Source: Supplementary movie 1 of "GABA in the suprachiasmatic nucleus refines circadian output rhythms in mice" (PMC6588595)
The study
The SCN is the brain's central circadian clock, and almost all its neurons contain the transmitter GABA. The authors culture SCN slices from fetal mice (embryonic day 19 or 20) with or without genes needed to make GABA or load it into vesicles, and record clock protein, calcium and firing.

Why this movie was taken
It is the wild-type reference recording. One cultured slice containing the paired SCN sits on a multi-electrode dish; the black spots are electrodes. Left (yellow): bioluminescence from PER2::LUC, a luciferase fusion reporting the clock protein PER2, 59 min exposure. Right (green): fluorescence of the calcium sensor GCaMP6s, delivered by a virus with a neuronal (synapsin) promoter, brighter when calcium rises, 2-3 s exposure. Both panels show the same slice, imaged once per hour; the printed clock runs from 0 to 92 hr. No drug is mentioned. No scale bar; each electrode is 20 × 20 µm.

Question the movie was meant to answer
How do PER2 and neuronal calcium signals behave over several days in a normal SCN slice, where in the slice, and how do the two compare in time?

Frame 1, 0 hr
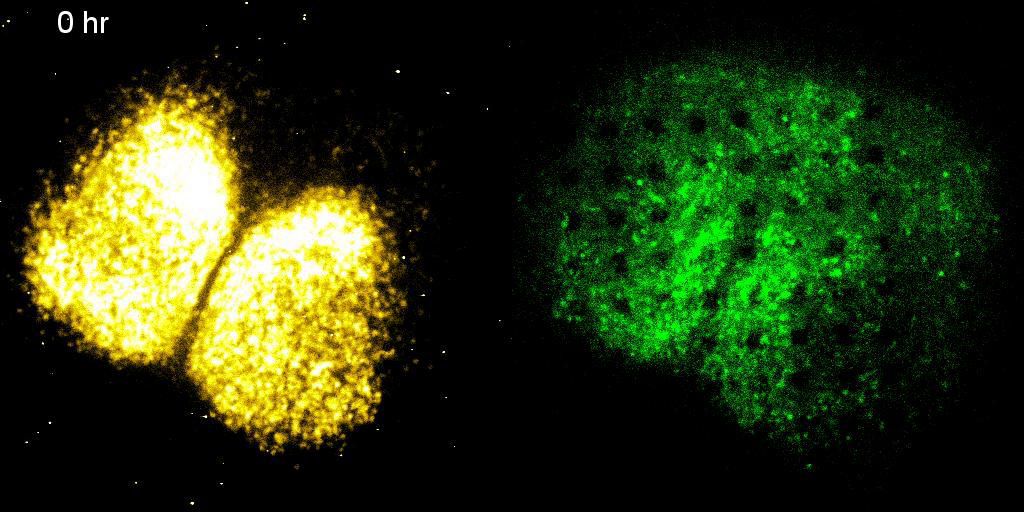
The paired SCN is a clock made of thousands of mostly GABAergic neurons. In each one, CLOCK-BMAL1 drives Per and Cry genes, whose proteins accumulate, repress their own transcription and are degraded, a loop of about 24 hours. This loop shapes membrane excitability and calcium, while firing, neuropeptides and GABA couple the cells. PER2::LUC reports clock protein abundance and GCaMP6s reports neuronal calcium, so hourly images can show whether the two rhythms persist, where each leads, and how far apart they peak. In other SCN slices, calcium usually peaks several hours before PER2.

At the start, PER2 is abundant in both nuclei, whose cells form two dense lobes separated by a narrow midline cleft. It is highest at one end of each lobe, most strongly in one nucleus; this is probably the dorsal end, since tissue continues beyond it while the opposite side looks like the slice's ventral edge. Saturation there hides finer differences. Calcium is high in many neurons flanking the midline and lower toward the outer parts of the nuclei. GCaMP also labels neurons well outside the PER2-rich lobes, as a pan-neuronal promoter should. PER2 therefore seems to be in a high phase, but one frame cannot show whether either signal is rising or falling.

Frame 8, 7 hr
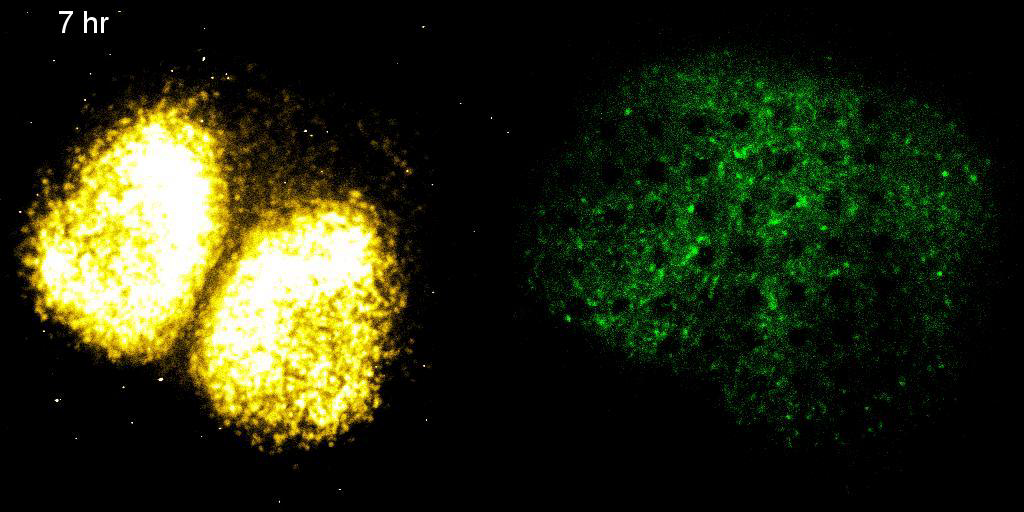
The two signals are moving in opposite directions over most of the SCN: neurons are lowering their calcium while PER2 is still accumulating. Calcium drops fastest in the first two hours in the dense groups flanking the midline, then declines more slowly until the nuclei barely stand out and only scattered cells stay bright. Neurons in the tissue beyond the nuclei dim much less, so bleaching alone is unlikely to explain the loss.

PER2 is not in one phase everywhere. It rises in the central and outer parts of both nuclei, where the saturated territory grows, and the outer part of one nucleus lags. The dorsomedial rims, however, are already losing PER2 from the first hours, so the cleft widens and blurs. The faint signal in the tissue beyond the lobes rises until about 4 hr, then starts to fall. The SCN as a whole therefore crests near 5 hr, with rim cells already past their crest and central cells still approaching it, although saturation blunts these peaks.

This fits calcium leading PER2, and rim cells leading the rest. Probably the neurons are passing from subjective day into evening: firing and calcium entry wane, while PER2 protein keeps building from Per2 mRNA made earlier.

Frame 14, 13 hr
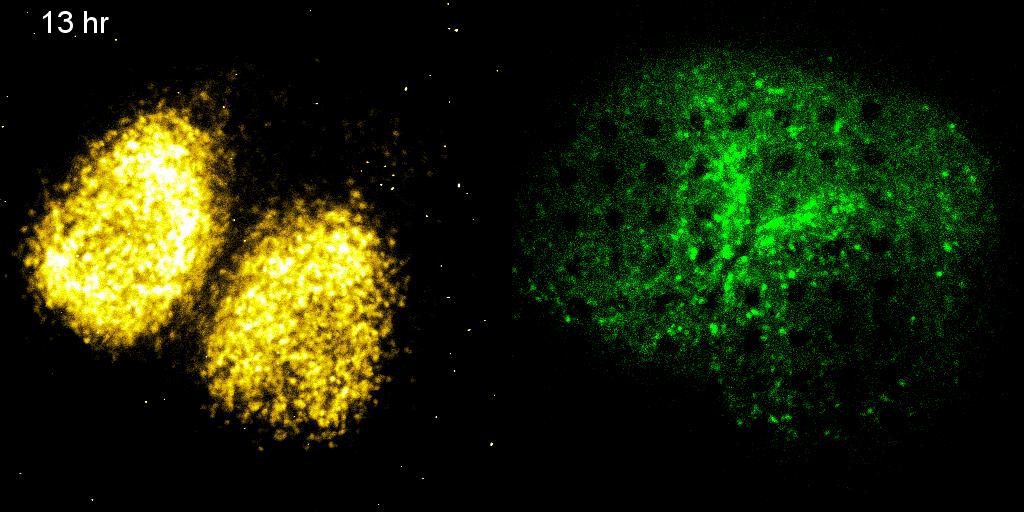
The clock has passed its PER2 crest and moved into the clearance phase, while calcium has turned the corner and begins a new rise. Central and outer cells reach their PER2 crest near 7-8 hr, after the rims, and PER2 then falls hour by hour in both nuclei and in the surrounding tissue. The saturated dorsal and midline territories shrink, and one nucleus keeps more PER2 along its midline side. Probably Per2 transcription is now repressed, so phosphorylation and proteasomal degradation outpace synthesis; a slow loss of luciferin could add to this, but only a rebound can separate them.

Calcium turns up at different hours in different places. Neurons along the dorsomedial rim of each nucleus are already brightening by 8 hr and form two dense bands by 13 hr. Cells at the ventromedial tip of one nucleus instead keep dimming until about 11 hr and are only starting to recover at 12-13 hr, while much of the outer SCN stays low. Such opposite local trends argue against bleaching or a change in illumination. The rim cells probably lead the network, regaining excitability and calcium entry, or releasing calcium from stores, several hours before the first ventral cells.

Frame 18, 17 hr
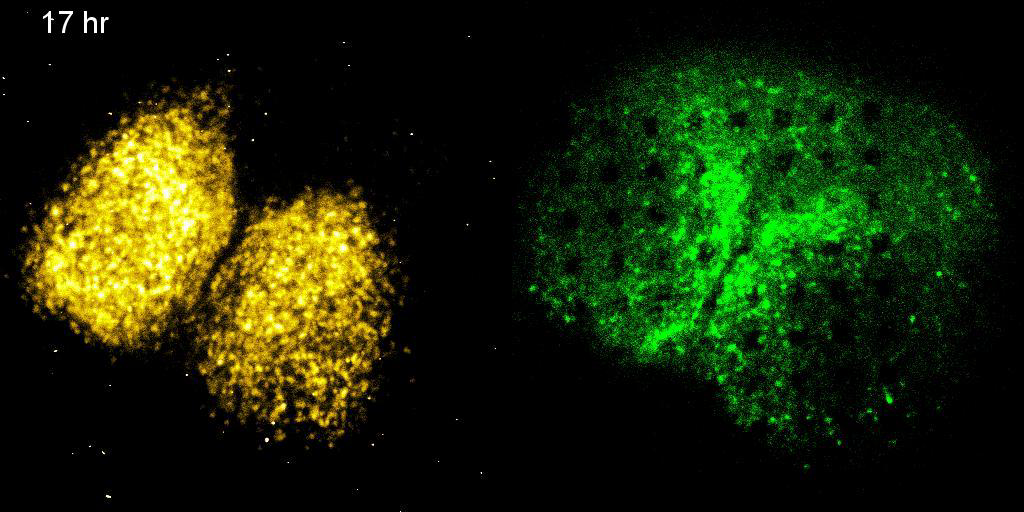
The SCN's two rhythms are now spreading through the network in the same order but hours apart. Calcium recruitment extends from the dorsomedial bands down both sides of the midline cleft. Neurons at the ventromedial tip of one nucleus, which began to recover near 12 hr, brighten every hour and form a dense group by 17 hr, while the outer part of the other nucleus stays low. The dorsomedial leaders reach their calcium crest at about the same time. This suggests a phase-ordered wave: each region probably becomes excitable at its own clock phase, with coupling holding the sequence together.

PER2 keeps falling in the central and outer SCN, with one nucleus still richer. In the dorsomedial rims of both nuclei, however, it bottoms out near 14-15 hr and climbs again, and by 17 hr the strip along the cleft is filling in, most clearly in the richer nucleus. These rim cells probably have begun a new round of PER2 synthesis, about seven hours after their calcium began rising. Such local recovery argues against luciferin loss as the main cause of the decline. Calcium may promote Per transcription through CREB, but timing alone cannot show that.

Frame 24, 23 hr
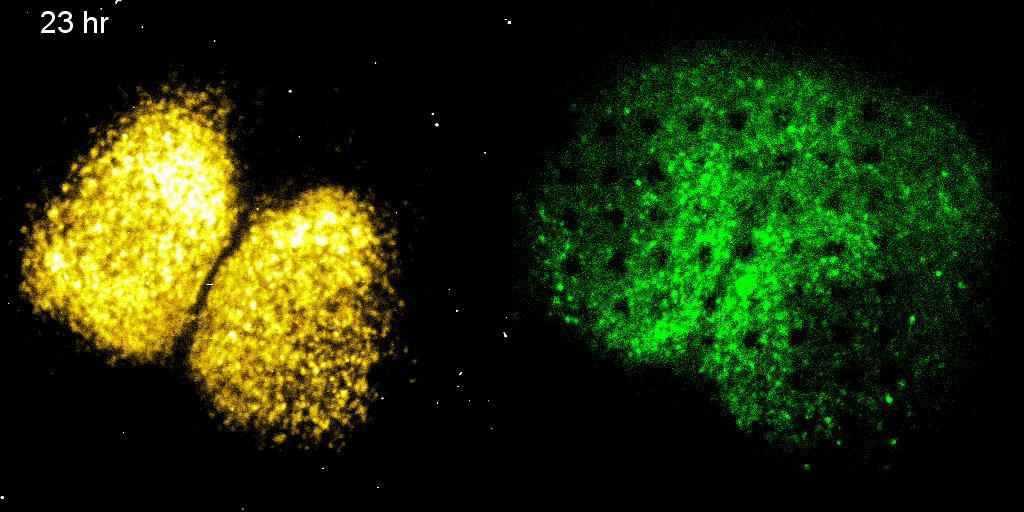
The SCN is well into its second PER2 accumulation, which spreads inward from the territory where calcium led. The dorsomedial rims, rising since about 15 hr, climb steeply and level off by 22-23 hr; cells just inside them turn up from about 18 hr, and one nucleus begins to saturate there. The medial strips and the ventromedial tip also fill, while the ventral and outer part of the other nucleus stays sparse, still near its trough. Such a regional rebound shows the fall was largely clock-driven clearance: repression has probably lifted, so new PER2 outpaces degradation. The PER2 rise follows the calcium rise by about seven hours in the leading rims and by five to six hours along the cleft and at the tip, so the delay is longest where the cycle starts.

Calcium has moved on. Dorsal bands lose density from about 18 hr, while ventromedial and central neurons brighten to a crest near 23 hr, so the leaders have passed their crest as followers join. The combination resembles the 0 hr state, dorsal-high PER2 with midline-high calcium, consistent with a period near one day.

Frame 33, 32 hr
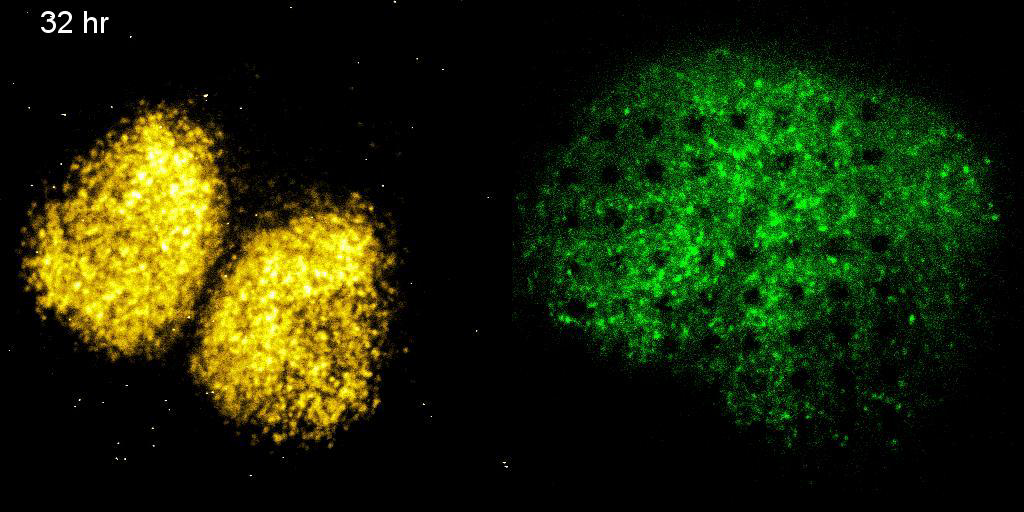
The second PER2 crest passes through the SCN as a sequence rather than at one moment, while calcium goes through another trough. PER2 crests in the dorsomedial rims near 23 hr and along the cleft and ventromedially near 25-26 hr, then falls there, so the cleft broadens. The central and outer cells of one nucleus keep gaining PER2 until about 31-32 hr and are only now at their crest. The faint signal in the dorsal notch grows to about 28 hr and then fades, so those sparse cells run a little later than the rims. Probably leaders are already degrading PER2 while late cells still translate it.

Calcium shows the same order. The dorsal bands reach their low near 30-31 hr, about a day after their previous one, and begin to brighten by 32 hr. Midline and ventromedial neurons, high until about 24 hr, are still falling. Calcium in the tissue beyond the dorsal edge rises while SCN calcium falls, so the loss is not global. Saturation is less extensive than in the first PER2 crest; luciferin loss, damping or weaker synchrony could each explain that.

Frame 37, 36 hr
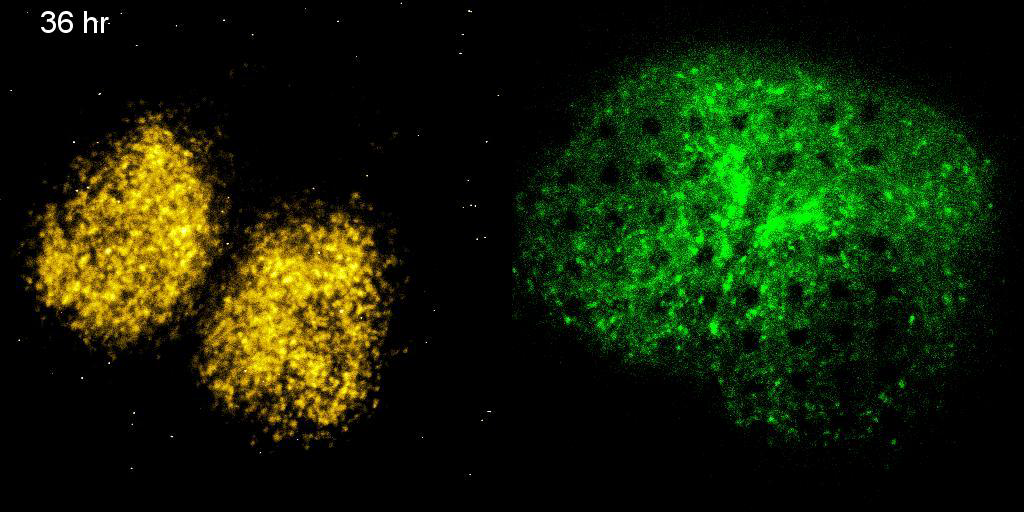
The dorsomedial leaders have started another calcium cycle while PER2 is still being cleared, so the offset between the two rhythms has returned. From about 32-33 hr, neurons along the dorsal and medial rims of both nuclei raise their calcium, and by 36 hr they form two dense bands facing the cleft, much as at 12-13 hr. That recurrence, about 24 hours later, is a good marker of the period. Outer neurons do not join. The ventromedial tip passes its low near 34 hr and has barely begun to recover, and central cells thin out as the bands grow. Calcium beyond the dorsal edge is high in this interval, with a brief extra rise near 35 hr.

PER2 falls fastest along the medial and dorsal rims, widening the cleft, and the faint signal in the dorsal notch disappears. Central and outer cells of one nucleus start to fall only after 32-33 hr. The calcium bands lie on these PER2-poor rims. Probably falling PER/CRY repression and returning excitability coincide there, but whether one causes the other is not shown. That the same cells lead again suggests a stable phase order, whether set by coupling or by intrinsic regional differences.

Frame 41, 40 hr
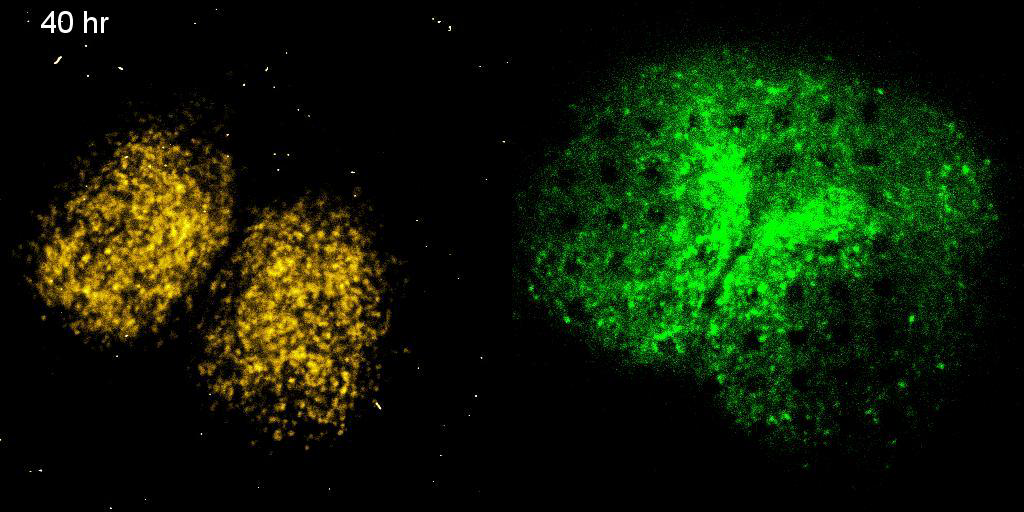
The SCN repeats its phase-ordered calcium recruitment while most of the nucleus still clears PER2. The dorsomedial bands thicken steadily toward their crest, and calcium rises down both sides of the cleft. Neurons toward the ventromedial tip of one nucleus brighten from about 38 hr and have joined by 40 hr, while the ventral and outer part of the other stays low. This resembles 16 hr, about a day earlier, so the order of spread recurs as well as the starting place.

PER2 declines through the central and outer SCN, but near 38 hr it bottoms out in the dorsomedial rims of both nuclei and begins to return. The refilling strip along the cleft is clearest in one nucleus; farther down the cleft, the opposite medial rim is still at its trough at 40 hr. Local synthesis has probably begun to exceed degradation in the rims, about six hours after calcium began rising there and close to the first cycle's delay. Opposite PER2 trends in adjacent cells argue for regional clock phases rather than a uniform loss of luciferin; coupling probably keeps those phases ordered, though this recording does not test that.

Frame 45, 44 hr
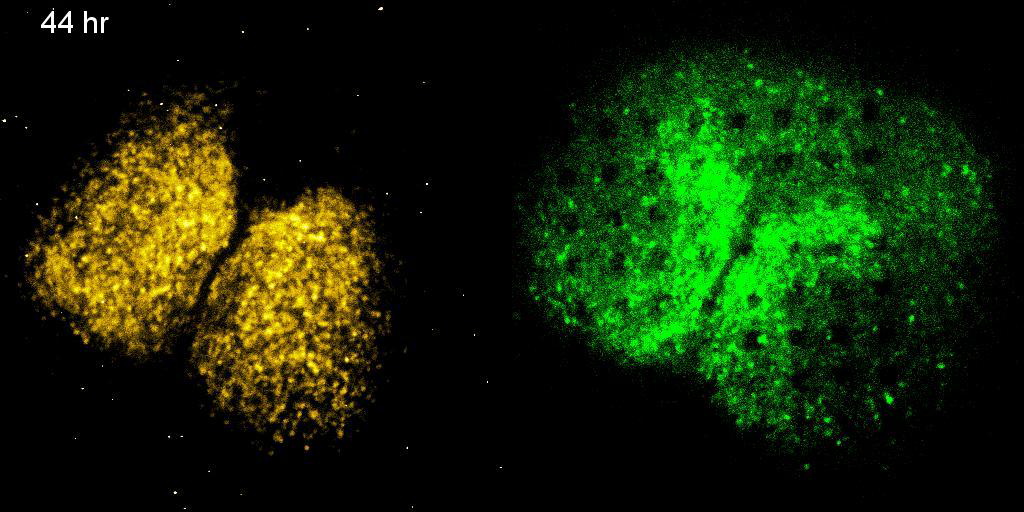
The SCN as a whole passes its PER2 trough and moves into a third accumulation, while calcium continues toward ventromedial neurons. The rise that began in the dorsomedial rims near 38-39 hr spreads inward from about 41 hr and reaches the dorsal tip that had nearly emptied. The medial rim that was sparse at 40 hr also fills strip by strip, leaving a sharp cleft by 44 hr. The ventral and outer part of that nucleus changes little, bottoming near 42 hr, so it probably runs later. The rims' upturn comes about 24 hours after the one near 14-15 hr, and their PER2 again trails their calcium by about seven hours.

Calcium bands broaden into the nuclei but lose density at their dorsal core after about 41 hr, while neurons at the ventromedial tip of one nucleus and the medial side of the other brighten. The leaders are probably past their calcium crest as PER2 synthesis overtakes degradation there.

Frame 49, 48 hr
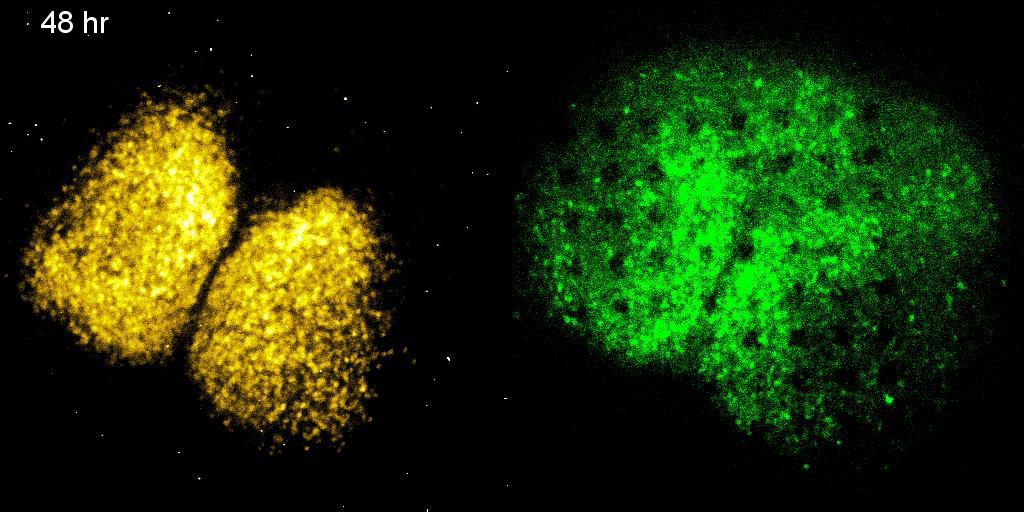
PER2 accumulation has become nucleus-wide, while the calcium leaders are coming down. PER2 rises hour by hour in both nuclei, and the dorsomedial rims level off by 47-48 hr, about a day after the same territory did so near 23 hr and at a lower level. The sparse ventromedial tip beside the cleft fills by 48 hr, about five hours after its calcium rise, so followers keep the same calcium-to-PER2 order as leaders. The ventral and outer part of the other nucleus gains PER2 too, but still trails. Outside the leading rims, synthesis probably still exceeds degradation.

Calcium loses density along the dorsal bands, most clearly in the dorsal arm of one nucleus, while midline and ventromedial neurons stay high. Neurons beyond the dorsal edge, low from about 45 hr, brighten by nearly half at 48 hr although the SCN itself barely changes, so this is not a shift in illumination. They may be receiving SCN output or following their own activity; a brief burst caught by the 2-3 s exposure is also possible.

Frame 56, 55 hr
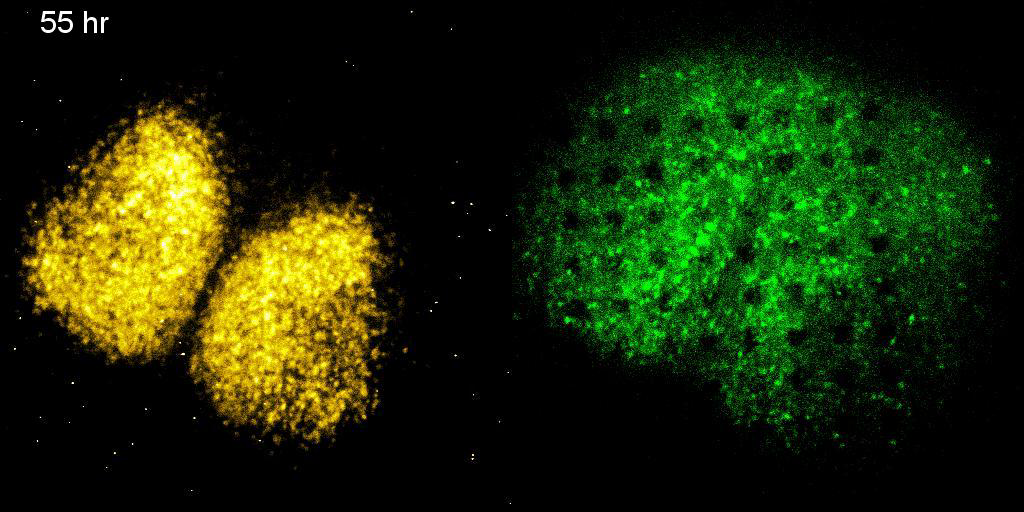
The SCN neurons have ended their third high-calcium phase, while PER2 has reached its crest and is starting to clear at the rims. Calcium falls first along the dorsal bands, then along the cleft and ventromedially. By 53-55 hr the nuclei barely stand out from the surrounding tissue, and the dorsal leaders are at their low near 55 hr, while ventromedial cells are still falling. Leader lows near 5-6, 30 and 55 hr are 24-25 hours apart. Beyond the dorsal edge, the 48 hr brightening faded by 49 hr and a similar one came at 51 hr, which favours brief bursts; beneath them, calcium there climbs steadily as SCN calcium falls.

PER2 builds in both nuclei until about 51-52 hr, and until 53-54 hr in central and outer cells, although the dorsomedial rims have been losing it since 49 hr. By 55 hr the medial rims thin and the cleft widens, while the interior stays high and the faint dorsal notch signal persists. Leaders are probably degrading PER2 faster than they make it, while followers are at their crest. PER2 thus peaks hours after calcium has begun to fall.

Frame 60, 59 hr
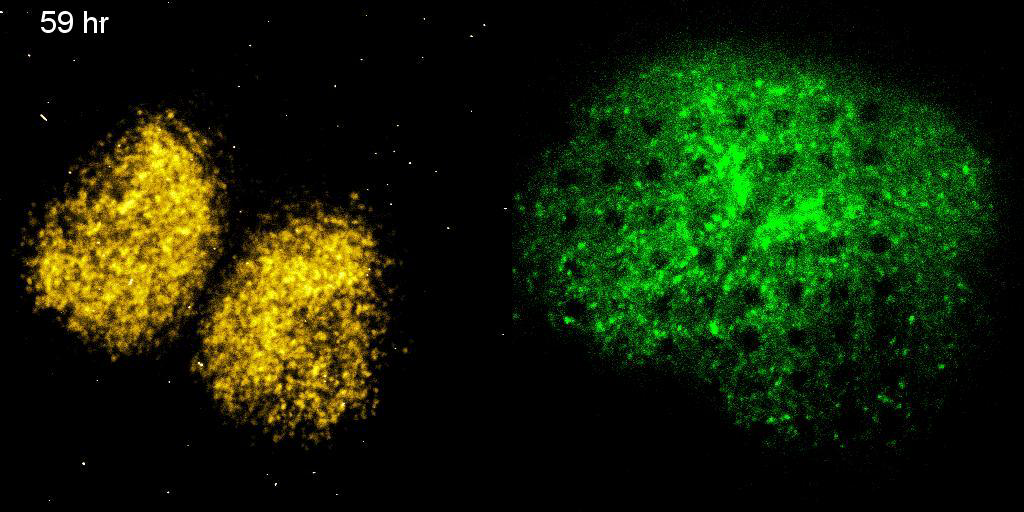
The dorsomedial leaders have begun a fourth calcium rise while PER2 clearance spreads through both nuclei. Neurons at the dorsal end of the cleft start to brighten near 57 hr, and by 59 hr they form two dense groups facing each other. This resembles 35-36 hr, about 24 hours earlier, so the same territory has led on every cycle recorded. Neurons farther down the midline of one nucleus, still fairly bright at 55 hr, dim as the leaders rise. Followers are therefore finishing one calcium cycle as leaders begin the next, which a uniform change in illumination or sensor could not produce.

PER2 falls steadily, first along the medial and dorsal rims, widening the cleft and emptying the notch; the dorsomedial high zone then fades too. The sparse outer part of one nucleus changes least. Degradation probably now exceeds synthesis in most cells, and excitability is returning in the leaders well before PER2 reaches its trough.

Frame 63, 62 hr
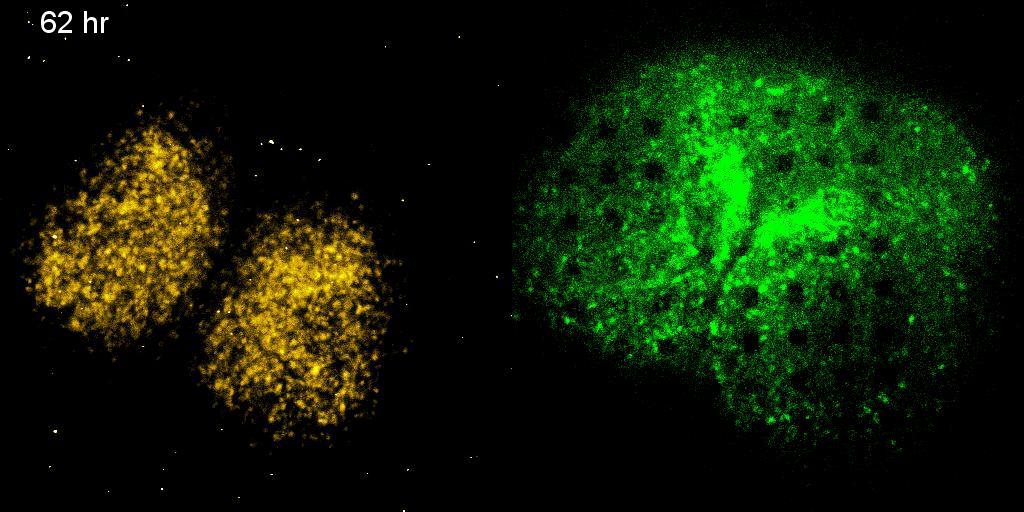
The dorsomedial leaders are recruiting their neighbours into the fourth calcium rise while the network keeps clearing PER2. From 59 to 62 hr, the two calcium groups grow each hour into broad, continuous bands. One extends dorsally and down its side of the cleft, and the other extends outward along the dorsal rim of its nucleus. Their cores now saturate, hiding any further rise there. Central neurons of one nucleus dim further, and the ventromedial tip, at its low near 60 hr, is only starting to recover, so calcium is being redistributed by clock phase rather than rising everywhere. Coupling may help recruit neighbours, but cells with similar intrinsic phases could produce the same spread.

PER2 falls steadily in both nuclei, so the dense sheet breaks into separate cells and the cleft-facing rims thin further. One nucleus keeps somewhat more PER2 in a dorsal-to-central zone. Degradation probably still exceeds synthesis even in the leaders: no rim refilling is clear yet, about five hours after their calcium began rising, in keeping with the earlier delays.

